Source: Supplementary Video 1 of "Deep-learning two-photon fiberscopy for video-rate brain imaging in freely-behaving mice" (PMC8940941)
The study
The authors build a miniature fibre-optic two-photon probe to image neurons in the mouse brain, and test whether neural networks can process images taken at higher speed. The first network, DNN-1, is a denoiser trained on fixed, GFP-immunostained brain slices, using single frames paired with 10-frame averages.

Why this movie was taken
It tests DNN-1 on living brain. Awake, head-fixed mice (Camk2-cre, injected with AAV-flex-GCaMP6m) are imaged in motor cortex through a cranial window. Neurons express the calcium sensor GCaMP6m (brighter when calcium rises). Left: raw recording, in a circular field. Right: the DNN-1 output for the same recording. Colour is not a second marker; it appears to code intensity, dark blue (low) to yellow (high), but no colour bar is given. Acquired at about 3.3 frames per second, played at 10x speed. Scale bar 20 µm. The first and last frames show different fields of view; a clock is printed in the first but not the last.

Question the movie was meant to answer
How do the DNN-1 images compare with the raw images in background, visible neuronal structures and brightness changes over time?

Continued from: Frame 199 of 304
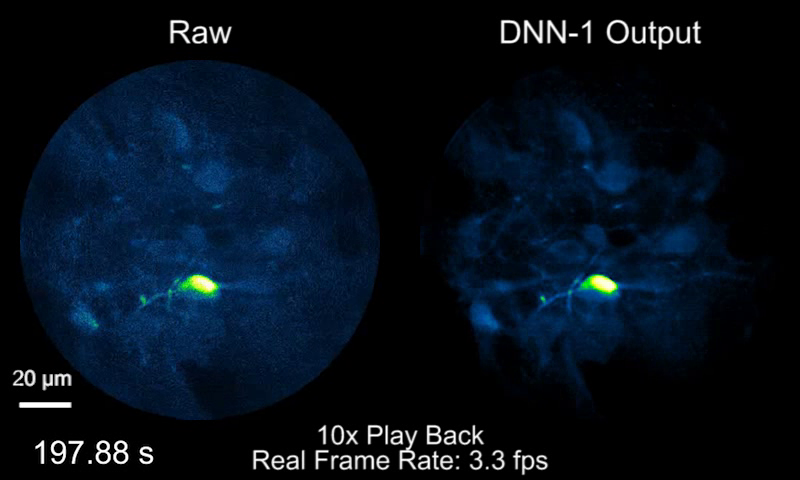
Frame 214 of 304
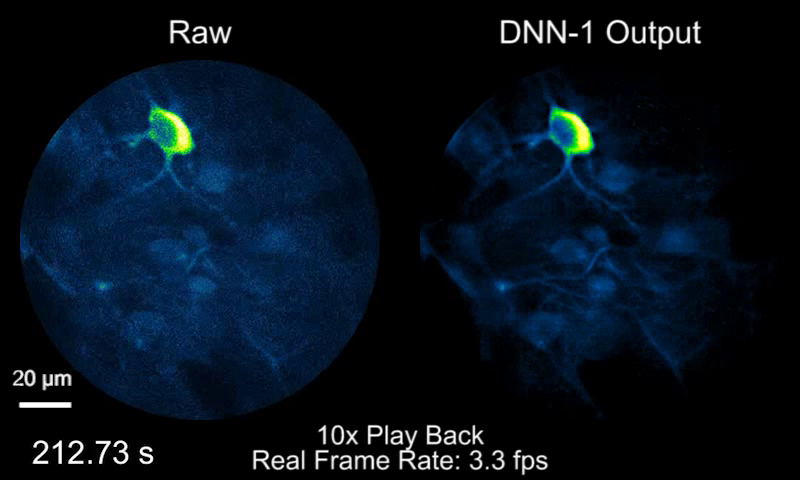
The neurons fall quiet after the spindle cell's second burst, until the upper oval neuron fires strongly. The spindle soma dims from 200.00 s to near baseline by 207.88 s, becoming evenly filled, while its beaded dendrite fades sooner; continued weak firing or sensor in its nucleus could slow this decline. A ringed soma with processes near the edge at 200.00 s, and another with several processes at 202.73 s, fade quickly. Scattered beads also light at 202.73 s, including two around the round soma, one of them between it and the upper oval cell, while both somata are dim. They are probably crossing neurites. A tiny spot beside the round soma, visible at 207.88 and 210.00 s, is probably a spine or bouton.

By 212.73 s the oval neuron's same flank is brightest around a darker nucleus, strengthening the case for one cell with asymmetric cytoplasm. Calcium also lights its forked dendrite, confirmed in the raw recording; DNN-1's continuous link between a distant bead and a central fork is less certain.

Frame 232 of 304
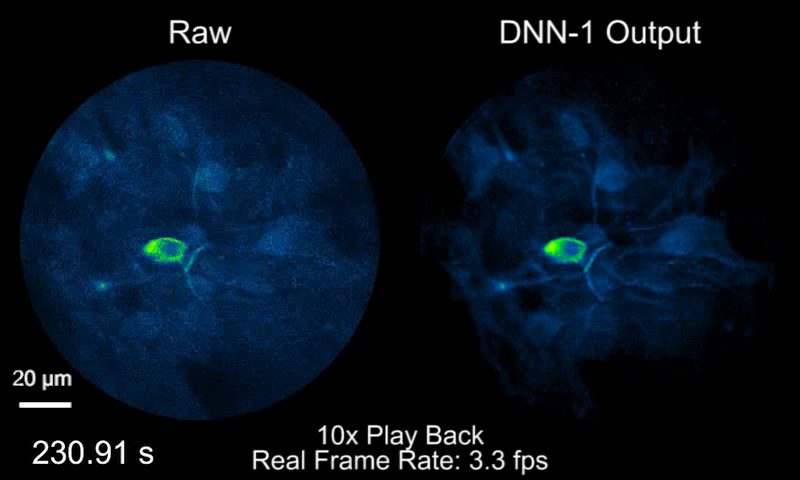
The neurons hand activity from the upper oval cell to local neurites, then to a central soma. The oval cell's dendrites fade by 215.76 s, while its thick cytoplasmic flank stays bright until an even body remains at 218.79 s. By then the large oval soma that burst at 177.88 s shows a cytoplasmic rim around a darker nucleus with one process lit, probably after a modest burst that clears by 221.82 s.

Two small sites then brighten. A spot about 2 µm wide, bright at 221.82 and 224.85 s beside a dim soma, could be a spine or bouton. The recurring neurite segment beside the multipolar soma lights at 223.94 s while that soma is dim, and again at 227.88 s, when the soma rises modestly too; the first flash shows that it can light independently, so it may be a crossing dendrite.

At 230.91 s the central oval cell fires, with a cytoplasmic cap on one side and a thin rim enclosing its nucleus, supporting the off-centre-nucleus reading. The curved neurite beside it lights too, but earlier brightened while this cell was quiet, so ownership remains uncertain. The raw recording confirms these events; DNN-1 draws the distant bead's thin neurite more continuously.

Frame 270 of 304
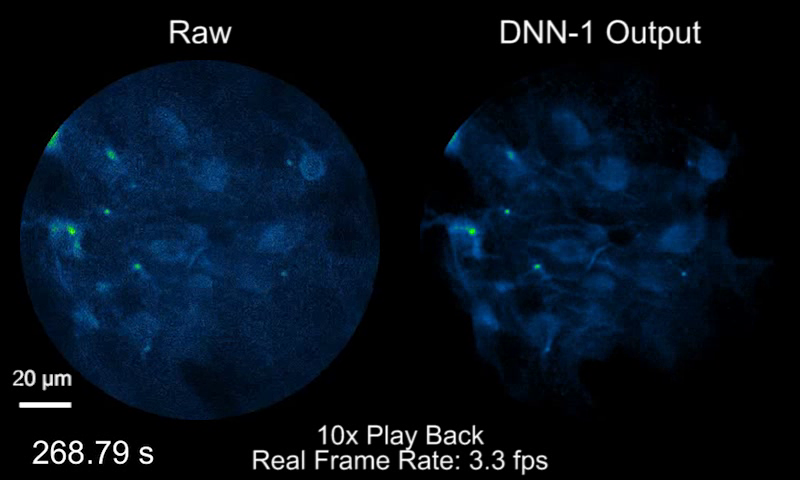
Activity passes from the central oval cell to its small neighbour, then to neurites and back to somata. The curved neurite is brightest at 231.82 s, and the small central soma it meets fires at 232.73 s, so it could be that cell's dendrite or a crossing neurite. By 236.97 s both somata have largely cleared, and at least six short segments over about 50 µm around the round soma are bright while neighbouring somata stay dim. They are probably dendrites of one or more neurons outside this plane; spikes spreading back through a dendritic tree could light them together. A ringed soma with several processes follows at 238.79 s, and most segments are dim by 243.94 s, when a branched neurite lights near the edge.

The multipolar neuron then bursts at 245.76 s, its dendrites lit around a darker nucleus, and is still slightly raised in the lull at 250.00 s. The distant bead lights with its neurite by 254.85 s, a stretch also visible in the raw recording. The upper oval neuron fires weakly at 260.00 s, the same flank brightest. The brightest earlier segment relights at 260.91 s without most of the others, favouring separate sources or local dendritic calcium over one always-shared tree. A patchy edge soma lights at 262.73 s and fades as another edge cell and a ringed soma appear. The raw recording confirms these events.

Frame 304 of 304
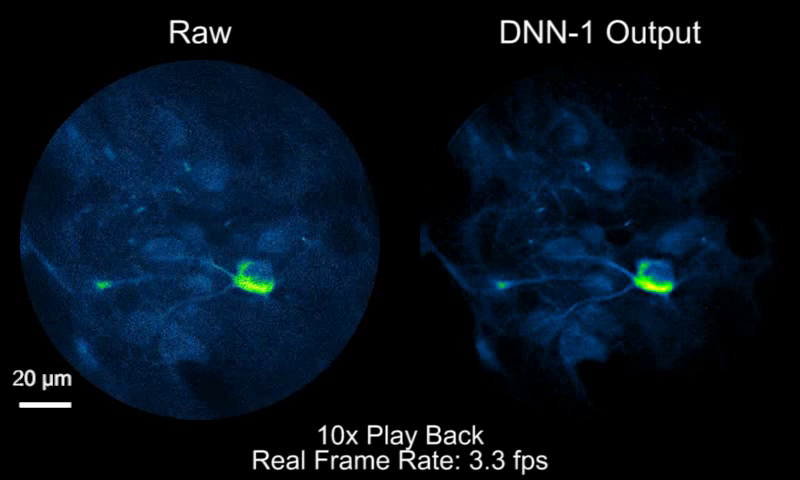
The crescent cell, which burst near 28 and 170 s, now fires two separate bursts. At 285.76 s calcium lights the same thick cytoplasmic crescent beside a darker nucleus, with two dendrites leaving one side; by 291.82 s it is near baseline, and in the last frame, about 303 s by frame number, it is bright again. The repeated pattern favours one cell with an off-centre nucleus. A bead about 60 µm away is dim during the first burst and peaks at 300.00 s, when the crescent cell is still silent; it is already fading when the cell fires, so it probably belongs to another cell.

Before this, at 270.91 s, the elongated cell lights along the same tapered band together with the spot beside it, as at 163.94 s, which strengthens the case that both are one cell. A large soma that lit at 270.00 s is brightest then too. A ringed edge soma rises at 273.94 s, then fires strongly and fills at 277.88 s. Between the crescent cell's bursts, branched neurites light at opposite edges, near 290 and 297 s, while most somata stay dim.

The raw recording confirms both crescent-cell bursts and the proximal dendrites. DNN-1 lowers background and preserves the timing; the stretch of neurite nearest the bead is also clear in the raw, but its longest faint links remain uncertain.

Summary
These excitatory motor-cortex neurons report activity through calcium. Spikes open calcium channels, calcium binds GCaMP6m and brightens it, and the signal fades as the cell clears its calcium. At time zero the round and elongated somata are brightest, then decline over more than ten seconds. Bursts then occur cell by cell, and most cells fire repeatedly: the multipolar neuron at 0.91, 36.97, 124.85, 165.76 and 245.76 s; the upper oval neuron most strongly at 40.00, 70.00, 160.91, 164.85 and 212.73 s; the spindle cell most strongly at 72.73, 136.97, 190.91 and 197.88 s; and the crescent cell at 27.88, 170.91 and 285.76 s and in the last frame. Quiet spells, such as 107.88 s, separate rounds of activity. Neurites often light while visible somata stay dim, as at 52.73 and 236.97 s. Staggered timing favours separate transients, although slow sideways drift and small focus shifts probably alter which structures appear. Sequential firing does not show that one neuron drives another.

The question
The movie clearly shows lower background and partly answers the rest. DNN-1 removes much of the raw haze while retaining active somata and their dark nuclei (160.91 s and last frame). It also evens out speckle within dim somata (52.73 s). Proximal dendrites become clearer, but the link from the oval cell to the distant spot is more continuous than the raw supports at 160.91 s, as are some faint central filaments; the neurite beside the distant bead, by contrast, is clear in the raw at 300.00 s. Brightness changes keep their timing: in bright, repeatedly active structures the displayed raw and DNN-1 signals correlate at 0.98 or above and peak in the same frame. The size of the rise differs, from about 0.9 to 1.4 times the raw display. Without a linear intensity scale or an independent reference, the movie cannot establish accurate amplitudes or prove that the faintest links are real.

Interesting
First, calcium repeatedly lights the same flank of the oval neuron (40.00 to 260.00 s), and the crescent cell shows its own fixed pattern in four bursts. This probably reflects thick cytoplasm beside an off-centre nucleus; I am fairly confident, though abutting cells remain possible. A red nuclear marker and a z-stack would test it.

Second, spots and neurite segments light beside dim somata (52.73, 236.97 s). One segment beside the multipolar soma flashes many times, mostly without it. They could be dendrites of out-of-plane cells, axons or local calcium entry. I am confident of the signals but not their source. Fast volumetric imaging with sparse labelling would trace their parents, and blocking NMDA receptors would test one route of local entry.

Third, some somata fade slowly and become evenly filled (round cell after 53.94 s, crescent cell after 170.91 s). Continued firing probably prolongs some fades, since the oval cell's decline pauses near 45 s. Sensor in the nucleus or slow clearance could also contribute, although calcium itself crosses the nuclear envelope freely in hippocampal neurons (PMC1950097). Simultaneous electrical recording and a nucleus-excluded sensor would separate these.

